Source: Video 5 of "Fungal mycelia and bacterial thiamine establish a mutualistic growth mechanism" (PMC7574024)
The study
The authors grow the fungus Aspergillus nidulans together with the bacterium Bacillus subtilis on agar medium and use live imaging, genetics and metabolite analysis to study how the two affect each other in space and in metabolism.

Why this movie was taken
It is the flagella-mutant counterpart of movies of flagellated B. subtilis on hyphae. The bacteria carry a deletion of hag (Δhag) and lack flagella. Green is fluorescence from the bacteria (ZsGreen in the paper's labelled strains). The first image also shows the A. nidulans hyphae by DIC; the last frame shows green fluorescence without the DIC view. Single panel. Scale bar 20 µm. The clock in the last frame reads 59:59.948, taken as minutes:seconds, matching the stated total of 1 h. The caption says one image every minute, but the file has 362 frames (about 329 distinct), so the true interval is unsure and may be nearer 10 s.

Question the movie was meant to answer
Do bacteria without flagella change position relative to the hyphae over an hour, and if so how fast and in which direction?

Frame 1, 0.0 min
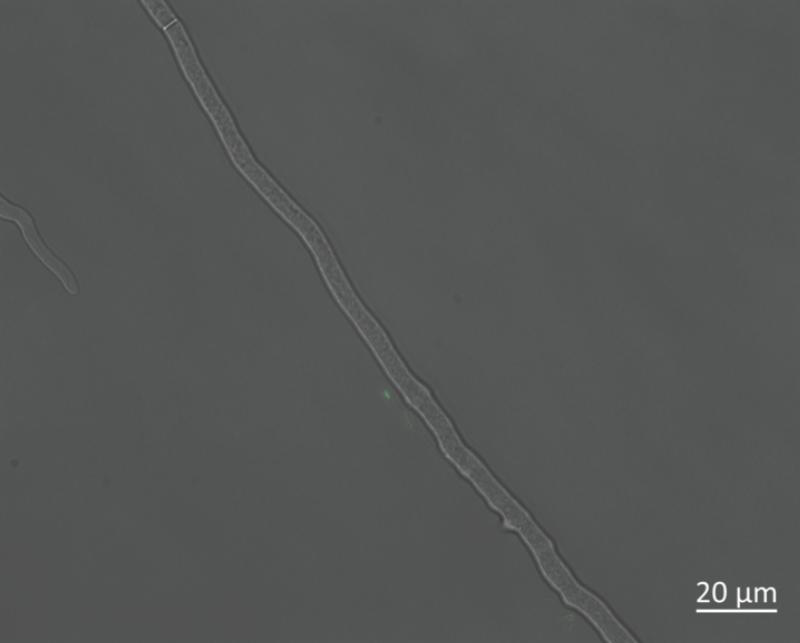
The system pairs a filamentous fungus with a rod-shaped bacterium on moist agar. Aspergillus nidulans grows as walled tubes that extend at their tips and are divided by cross-walls. One wide hypha crosses the field, with granular cytoplasm and a septum near its upper end, while a thinner hypha ends in a tapered tip at the left. A small bump on the main hypha's flank could be an emerging branch, but one frame cannot show that.

Bacillus subtilis normally swims by rotating helical flagella built from the flagellin Hag. In other fungal-bacterial pairs, bacteria swim through the liquid layer around hyphae (Serratia on Mucor, PMC5780524), using it as a path across surfaces they would cross poorly alone. Deleting hag removes the propeller, so any displacement here must come from something else: Brownian motion, fluid flow, pushing by growth, or surfactant-aided sliding.

One fluorescent rod, roughly 2 µm long, lies a few micrometres from the hyphal wall, with fainter cells beside the same flank farther along. They could share a liquid film whose edge is not visible. The still carries no clock, and its few signals fit where cells lie at the end of the fluorescence series rather than at its start. It therefore maps the hypha's course but cannot give the bacteria's starting number or positions.

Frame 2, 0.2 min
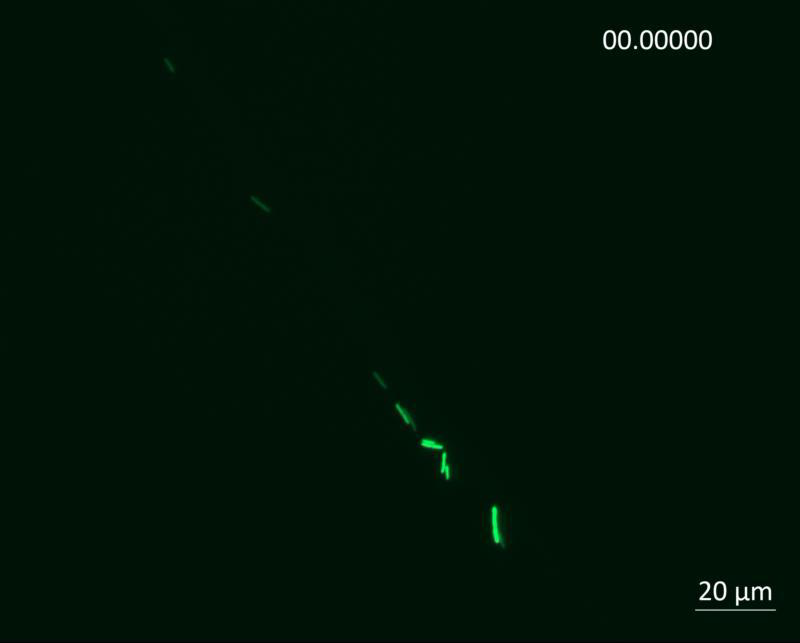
The bacteria form a loose file along one flank of the hypha: about ten ZsGreen-labelled rods trace its course, their centres mostly within about 3 µm of the wall mapped by DIC. The two views can be compared because the hypha's faint fluorescent band runs along the DIC outline. Several rods lie nearly parallel to the axis, while the brighter lower ones sit obliquely. Wall contact or a narrow liquid film probably confines them, though neither is resolved here. Dimmer cells may be out of focus around the curved hypha or contain less ZsGreen.

Side-by-side and end-to-end pairs could be recent sisters, and the longest rod, about 9 µm, is probably an unseparated chain. Growth after earlier attachment could make such a file without swimming.

The clock reads zero here, so this frame is the reference for movement. None of its bright rods appears in the DIC view. That mismatch fits the DIC picture having been taken at another time, not cells arriving within seconds: B. subtilis needs tens of minutes to double.

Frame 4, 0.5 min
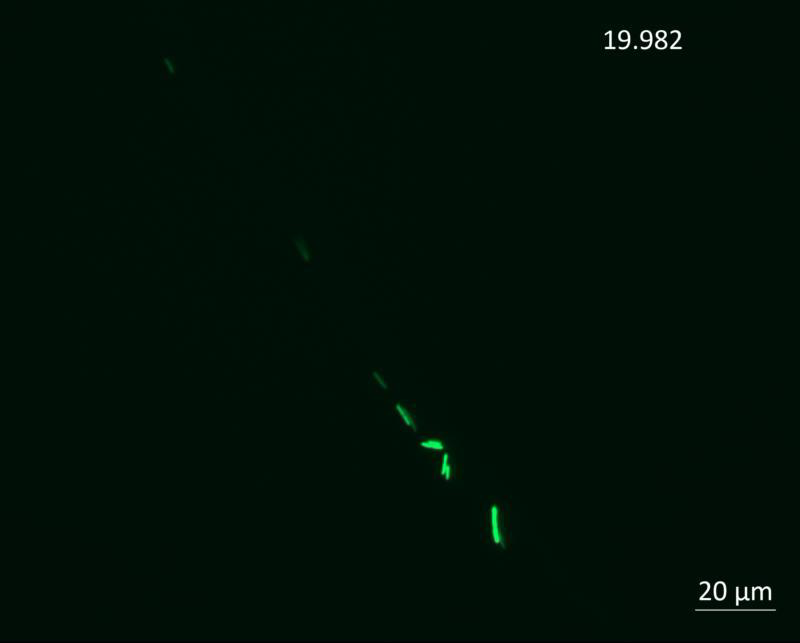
One flagella-less rod is carried along the file, while most of its neighbours stay put. If it is the same cell throughout, the dim, isolated upper rod travels about 8 µm in each of two 10 s steps toward the clustered bacteria, roughly 0.8 µm/s and nearly parallel to the file. Free B. subtilis typically swims at tens of µm/s, and a rod this size should diffuse only a few micrometres in 10 s. Two similar steps in one direction therefore suggest passive transport, probably by flow in a liquid film beside the hypha. Growth is far too slow.

The rod also turns and becomes blurred, as expected of a loosely suspended cell shifting in depth or moving during exposure. The lower rods probably adhere to the wall or agar, or sit where the film is thinner or still. Within the bright side-by-side pair, the partners slide by up to about a micrometre, perhaps through thermal jostling. One drifting cell does not yet establish a general direction.

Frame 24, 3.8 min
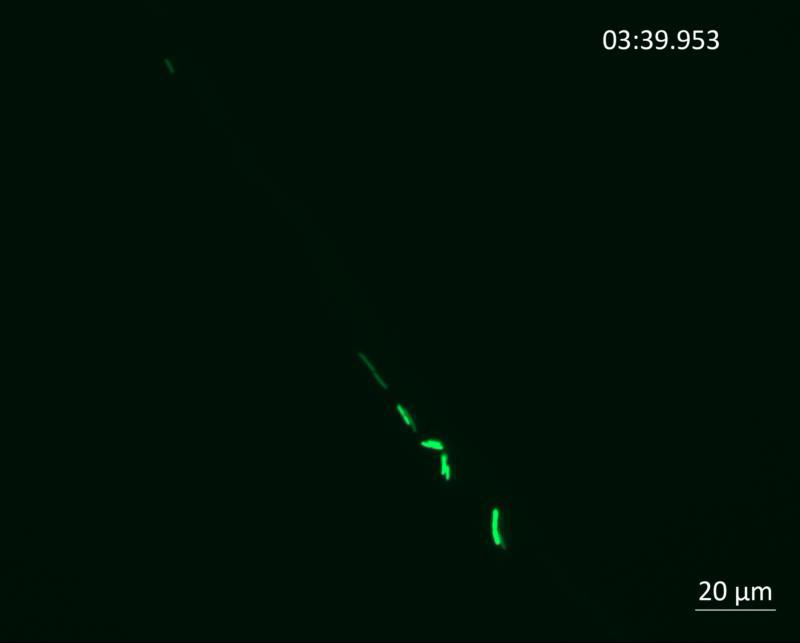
The drifting flagella-less rod moves in stop-and-go fashion and ends up joining the file. It covers about 18 µm more by 0:50 on the clock (roughly 0.6 µm/s), then stays within about a micrometre until at least 2:00. By 2:30 it has advanced another 12 µm or so and lies end to end with a stationary dim rod, where it remains. The longer shape there is therefore two cells meeting, not one cell growing.

A freely suspended rod should diffuse several micrometres during such a pause, so the cell was probably pinned by the wall, agar or a thin spot in the liquid film, then released. Uneven film flow could carry it onward, and contact, adhesion or capillary forces could hold it against its neighbour.

The bright pair swings into closer alignment, and the longest chain bows and slips by about a micrometre, showing loose anchorage. The other cells hold position, so transport still rests on one cell.

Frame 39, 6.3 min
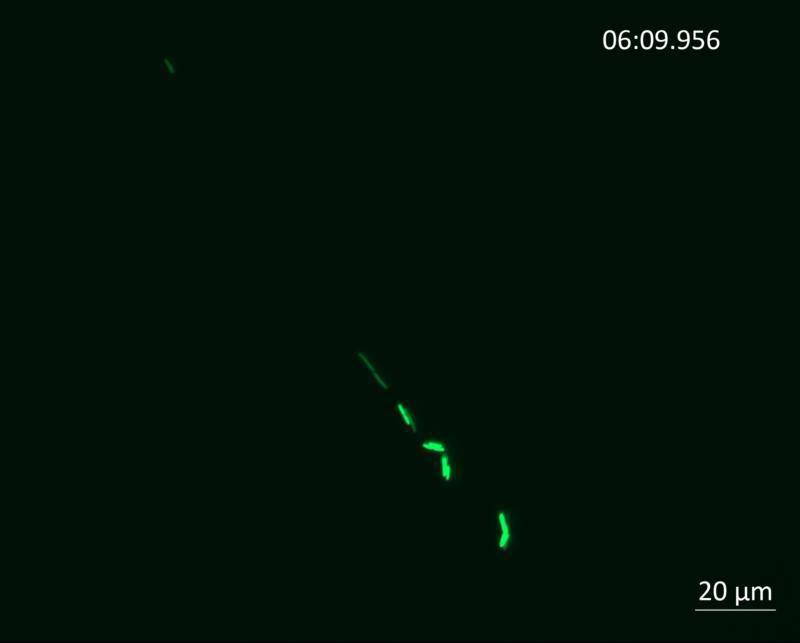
The longest Δhag chain comes partly loose and folds, while the rest of the file stays put. It straightens from its bowed shape over about a minute, then barely changes until 5:50. By 6:10 it has bent sharply near its middle and shifted about 2 µm, roughly in the direction the drifting rod took.

The two arms are each about 4 µm long and remain nearly straight, which fits stiff cells or cell groups hinged at a septum and supports the earlier reading of an unseparated chain. Growth is too slow to produce this change in 20 s. It could have stored strain in a pinned chain that was then released, but a shift in the liquid film or loss of an adhesion point is equally plausible. Whether the halves are detaching is not resolved.

The bright pairs adjust by less than a micrometre, and the docked dim rods and distant upper rod hold still. Sustained flow carrying the whole file is therefore unlikely, unless these cells are anchored.

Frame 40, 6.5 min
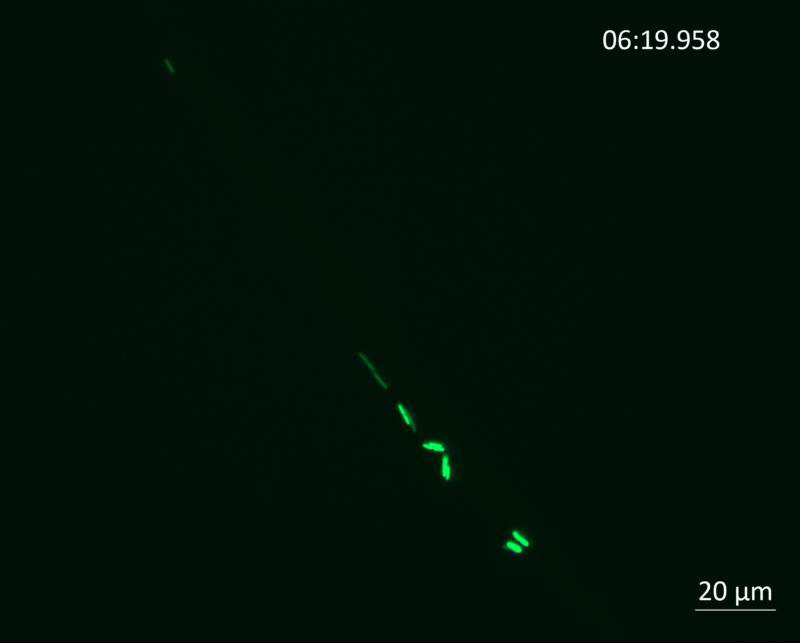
The longest Δhag chain comes apart into two bodies that move together. Within 10 s its sharply hinged arms have become two nearly parallel rods, each about 4 µm long, with a dark gap between them and no visible link at either end. That weakens the idea that the arms remained joined, though a thin wall remnant would not show. They were probably sister cells or short cell groups whose septal wall autolysins had already mostly cut, so bending could finish the break. Two units held end to end only by contact or capillary forces would look the same.

The pair's centre also shifts about 4–5 µm away from the rest of the file, in the direction the drifting rod took, and both rods turn closer to the file's axis. A local surge or rearrangement of the liquid film after anchorage failed could do this, and neither growth nor flagella can. The other cells stay put, so the force or the release was local.

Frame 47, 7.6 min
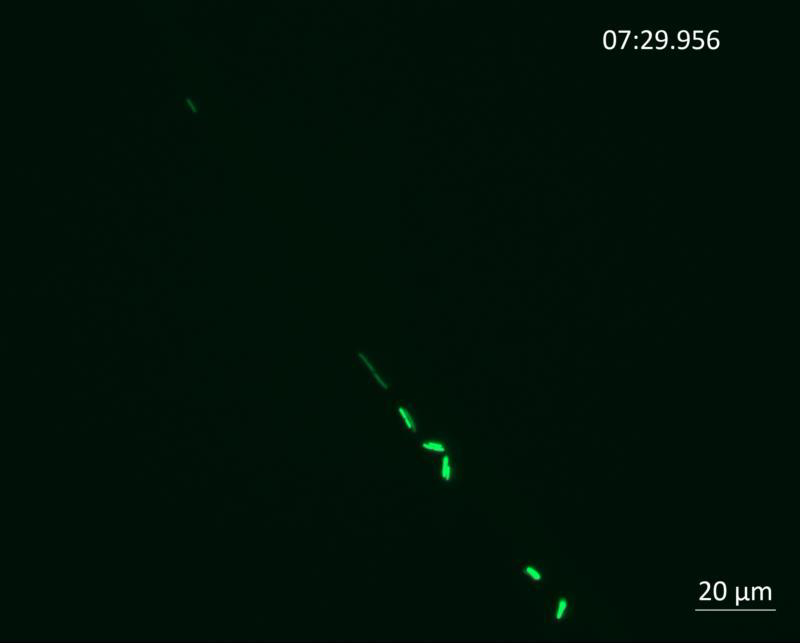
The two Δhag bodies from the broken chain now separate completely, so no wall link remained between them. One leads by about 10 µm in 10 s (1 µm/s), while its sister stays put until after 6:50, then follows by about 8 µm. The leader pauses around 6:40–6:50, travels about 20 µm overall and turns oblique to the file.

The distant upper rod also comes loose and advances about 11 µm in steps. It travels the same way although it starts about 150 µm from the pair. This weakens my earlier reading of a purely local surge: film flow along the hypha probably acts over a longer stretch, moving only cells that are not pinned. The upper rod and the leader both pause around 6:40–6:50, but their first steps differ in timing, so local release matters too. Brownian motion would not favour one direction, and swimming is excluded.

The clustered cells remain anchored, apart from one bright rod slipping about 1 µm along its dim neighbour, also in that direction.

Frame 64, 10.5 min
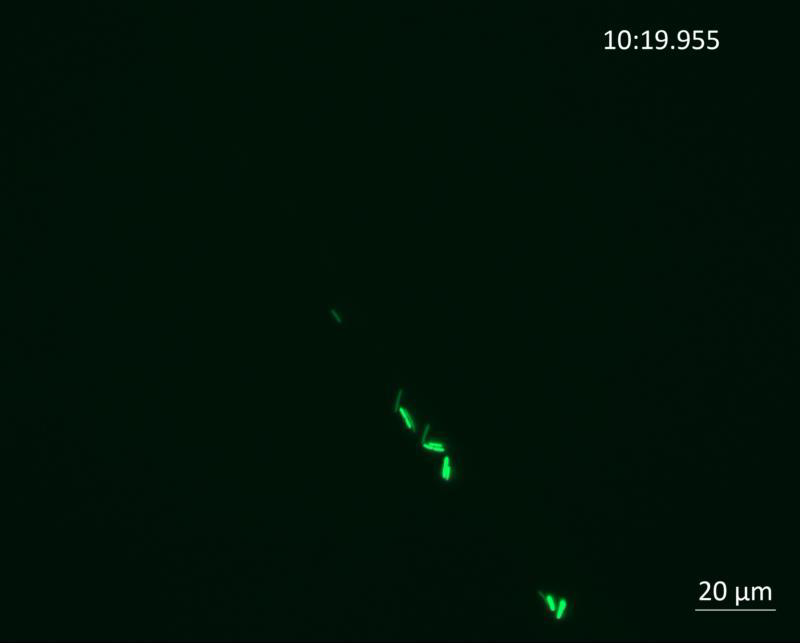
Passive transport of the Δhag cells is now clear in several of them, and it is always in the same direction. The upper rod travels about 62 µm toward the cluster by 8:50, in steps of about 2–13 µm per 10 s. It then creeps about 2 µm and stops, still some 8 µm short of its nearest neighbour, end to end, so collision did not stop it. Pinning at a thin or rough spot in the liquid film is more likely.

The docked dim rods hold until 9:40, then kink and shift at 9:50. The leading one breaks away first: it lies beside the upper bright pair at 10:00 and has gone past it to the middle pair by 10:10. The trailing rod follows and docks against the upper bright pair by 10:20. Their contact was therefore reversible, which supports the earlier reading of two cells meeting. Neither bright pair has visibly moved, so anchored cells probably act as obstacles or capillary traps, though the upper pair held its first visitor only briefly.

Downstream, the trailing bright sister moves about 9 µm and comes to rest beside its stationary leader. A dim rod beside it may be the one that lay at the lower end of the unbroken chain, but it was not visible throughout.

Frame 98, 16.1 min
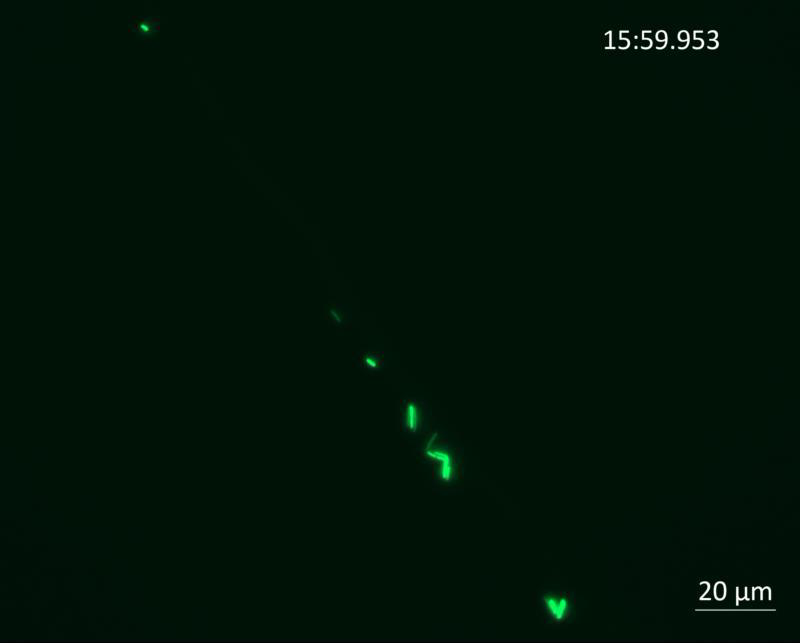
Another Δhag cell now travels most of the file's length, strengthening the case for passive, one-way transport along the hypha. Two short bright cells enter from beyond the field edge together at 11:50, nearly end to end. They come apart between 12:50 and 13:00, probably as sisters separating, and the trailing one then stays put. The leader barely moves until 14:10, covers about 22 µm by 15:00, then about 71 µm in the next minute, including a step of about 19 µm in 10 s (2 µm/s). It passes the pinned dim rod without visibly displacing it, so that cell does not block the route. Film flow probably runs past it, carrying only cells that are free. In artificial films, flow likewise carries non-motile bacteria (PMC9476585).

Within a minute of the dim rods docking, the upper bright pair swings round and the middle pair slips 2–3 µm against its neighbour. These pairs were therefore less firmly anchored than I said; drag on the new arrivals, or capillary forces, may have shifted them. The cluster then hardly changes. The upper dim rod becomes indistinguishable, probably hidden beside its bright neighbour, and the downstream sisters draw together into a V.

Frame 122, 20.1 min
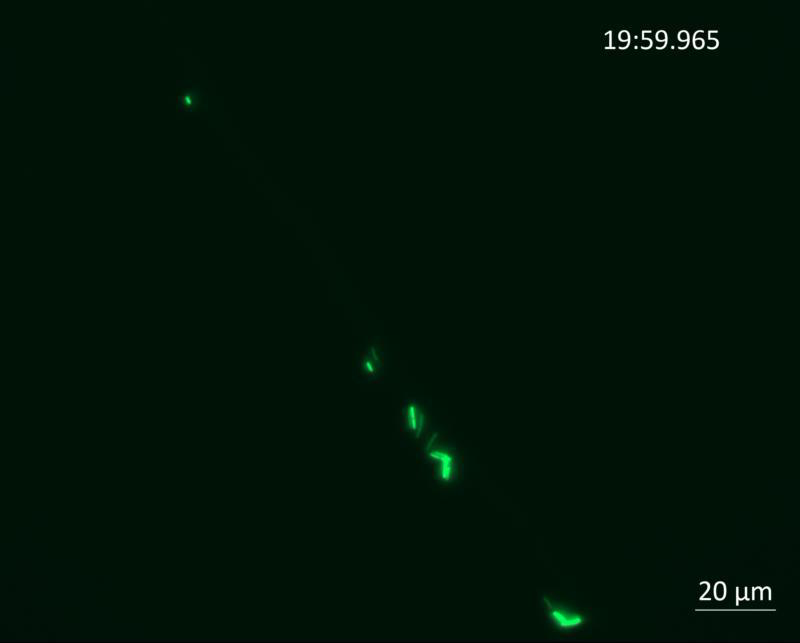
Several pinned Δhag cells come loose within about a minute and move the same way as the others, as if the liquid film pulsed along the hypha. The trailing short cell far upstream jumps about 3 µm between 16:20 and 16:30. The dim rod that had been nearly still since 8:50 creeps about 2 µm by 16:40, then covers about 12 µm by 17:10. It stops beside the short bright leader, which had already turned closer to the file's axis, and stays there, probably held by contact or capillary forces. Between 17:00 and 17:10 the downstream sisters' V opens wide.

This upstream-to-downstream order would fit a pulse, although independent failures of each cell's hold could coincide. In other systems, pulsing films along Pythium hyphae move bacteria rapidly (PMC13637486), but no film is seen here. The short cell then holds again until about 19:00 before moving some 18 µm by 20:00, while the cells downstream do not travel. Local release therefore matters too. The upstream sister slides a few micrometres at 17:50, exposing a dim rod at its upstream end.

A dim rod also reappears beside the upper bright pair by 20:00, supporting the idea that it had been hidden there.

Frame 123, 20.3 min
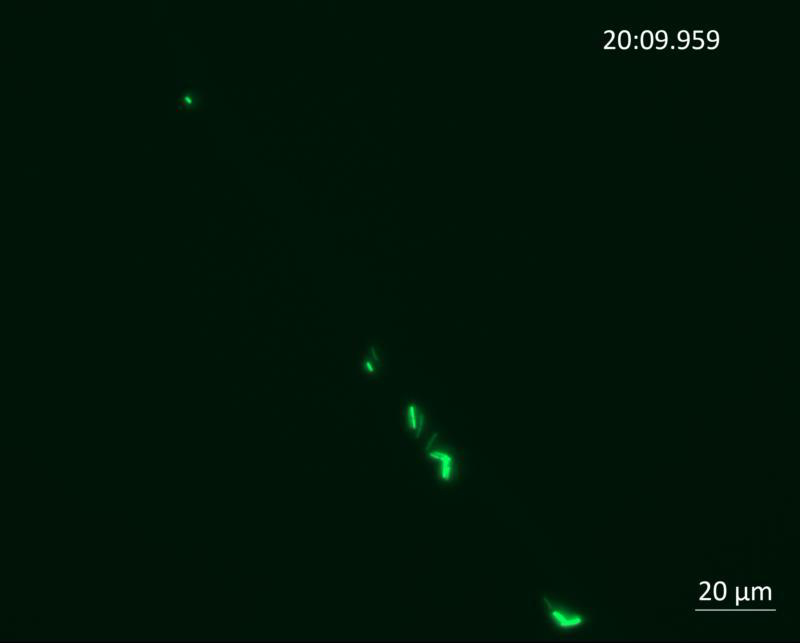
The Δhag cells hold their places for these 10 s, including the trailing short cell far upstream, which has paused again after its recent advance. At its latest average pace (about 12 µm in 40 s) it should have gone another 3 µm or so, and a free cell of this size would typically diffuse a couple of micrometres. Its lack of displacement therefore suggests that it is held again, probably by the hyphal wall, the agar or a thin spot in the liquid film, although 10 s is too short to exclude a brief lull in flow. It may have turned slightly in place, which would fit a loose hold, but it is too small to be sure.

The docked dim rods, the bright pairs and the opened downstream V keep their positions and angles, so no flow pulse is evident here. The stillness fits the stop-and-go drift already described but does not separate pinning from a pause in flow.

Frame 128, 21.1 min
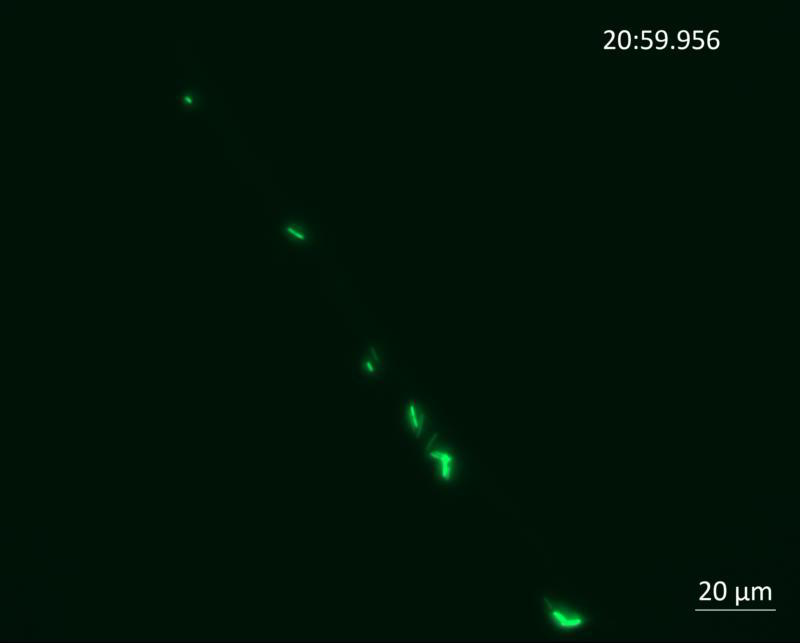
A new Δhag rod, about 4.5 µm long, is carried in from upstream and travels the same way as the others. This helps settle the question left open last time: something is moving cells along the file while the short upstream cell stays still. The rod enters view at 20:20 on the clock and passes that cell between 20:30 and 20:40 without visibly displacing it, so the short cell is probably pinned rather than waiting out a lull in flow.

The rod's successive 10 s steps are about 12, 20, 20 and 12 µm. Its peak of roughly 2 µm/s matches the fastest step of the short leader about five minutes earlier, although this rod is longer. Two cells of different length reaching the same speed fits carriage by a common flow. It turns as it goes, ending more oblique as it slows, as might happen if one end meets more drag in an uneven liquid film. Directed steps this long rule out diffusion, though the flow itself remains inferred.

The downstream cells keep their places, apart from a slight turn of one bright rod well ahead of the newcomer, so contact did not cause it.

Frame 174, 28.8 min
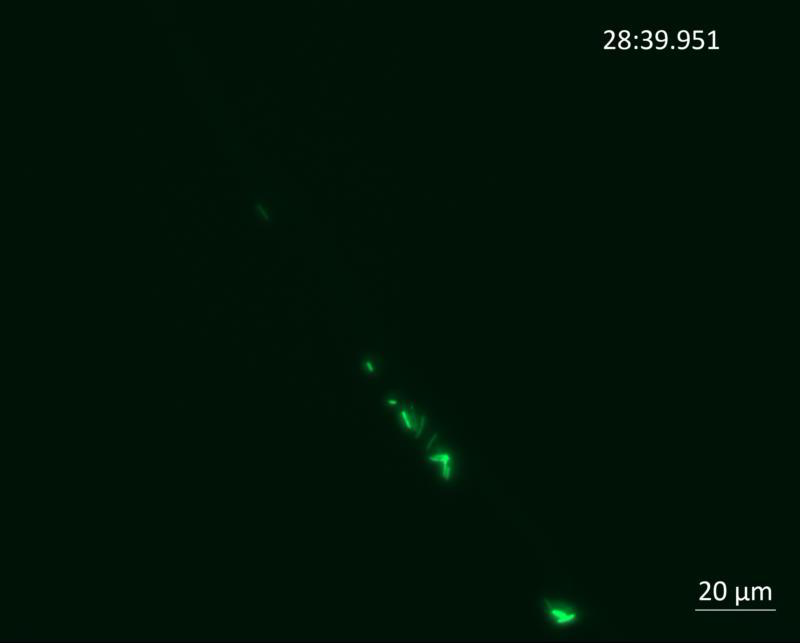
The Δhag cells keep drifting one way and increasingly collect around the anchored pairs, which act as a leaky trap. The fast newcomer slides over or past the pinned short leader at 21:30 on the clock and docks at the upper bright pair by 21:40, about 54 µm on. That group's rods then splay apart over the next half minute. The dim rod beside the short leader slips away between 23:10 and 23:20 and joins the same group by 23:30, about 16 µm on.

The long-stationary upstream short cell is released just after 26:10 and moves about 66 µm by 27:20, in steps of up to 20 µm per 10 s. A dim arrival had stepped up nearly end to end with it by 26:10, so a nudge or capillary disturbance may have freed it, though spontaneous release is possible. The short cell overlaps the pinned leader at 27:30 and lies just upstream of the group by 27:40. The leader keeps its place, angle and lower brightness, so the short cell probably passed it rather than exchanging places. The dim rod follows in bouts, reaching about 36–39 µm beyond its earlier stop by 28:40.

The downstream sisters fold together and shift slightly upstream, so local rearrangements need not follow the drift.

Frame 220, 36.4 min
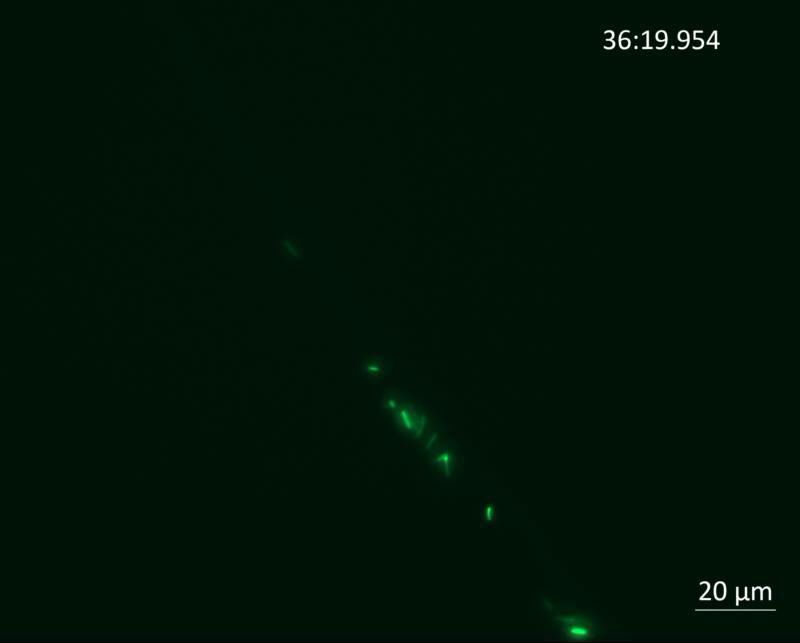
The trap formed by the anchored Δhag cells now leaks from within: the middle bright pair loses one of its own members. That rod swings outward at 30:00 on the clock and lies about 10–13 µm downstream 10 s later (roughly 1 µm/s). It stays there at least until 36:20, turning now and then. It stops in open space, so the hypha, agar or a thin liquid film probably caught it rather than another bacterium.

The downstream sisters start to rearrange in the same 20 s, so a shared film-flow pulse could explain both. The distant dim rod did not respond, although it had advanced about 10 µm shortly before, between 28:40 and 29:20. One sister meanwhile loses most of its ZsGreen signal. Only one bright arm remains by about 30:30, and when that rod swings toward the field edge at 31:10 it uncovers dim rods in the place it left. The missing sister therefore probably faded in place, by tilting, defocus or leakage, rather than leaving the field.

The later changes are mostly pivots. The short leader turns by 33:20, shifting about a micrometre, and the downstream bright rod also turns, as if each were held at one point. The remaining bright arm of the middle pair dims, through tilting, bleaching, leakage or loss of an overlapping cell. Net drift keeps its direction, but pauses dominate.

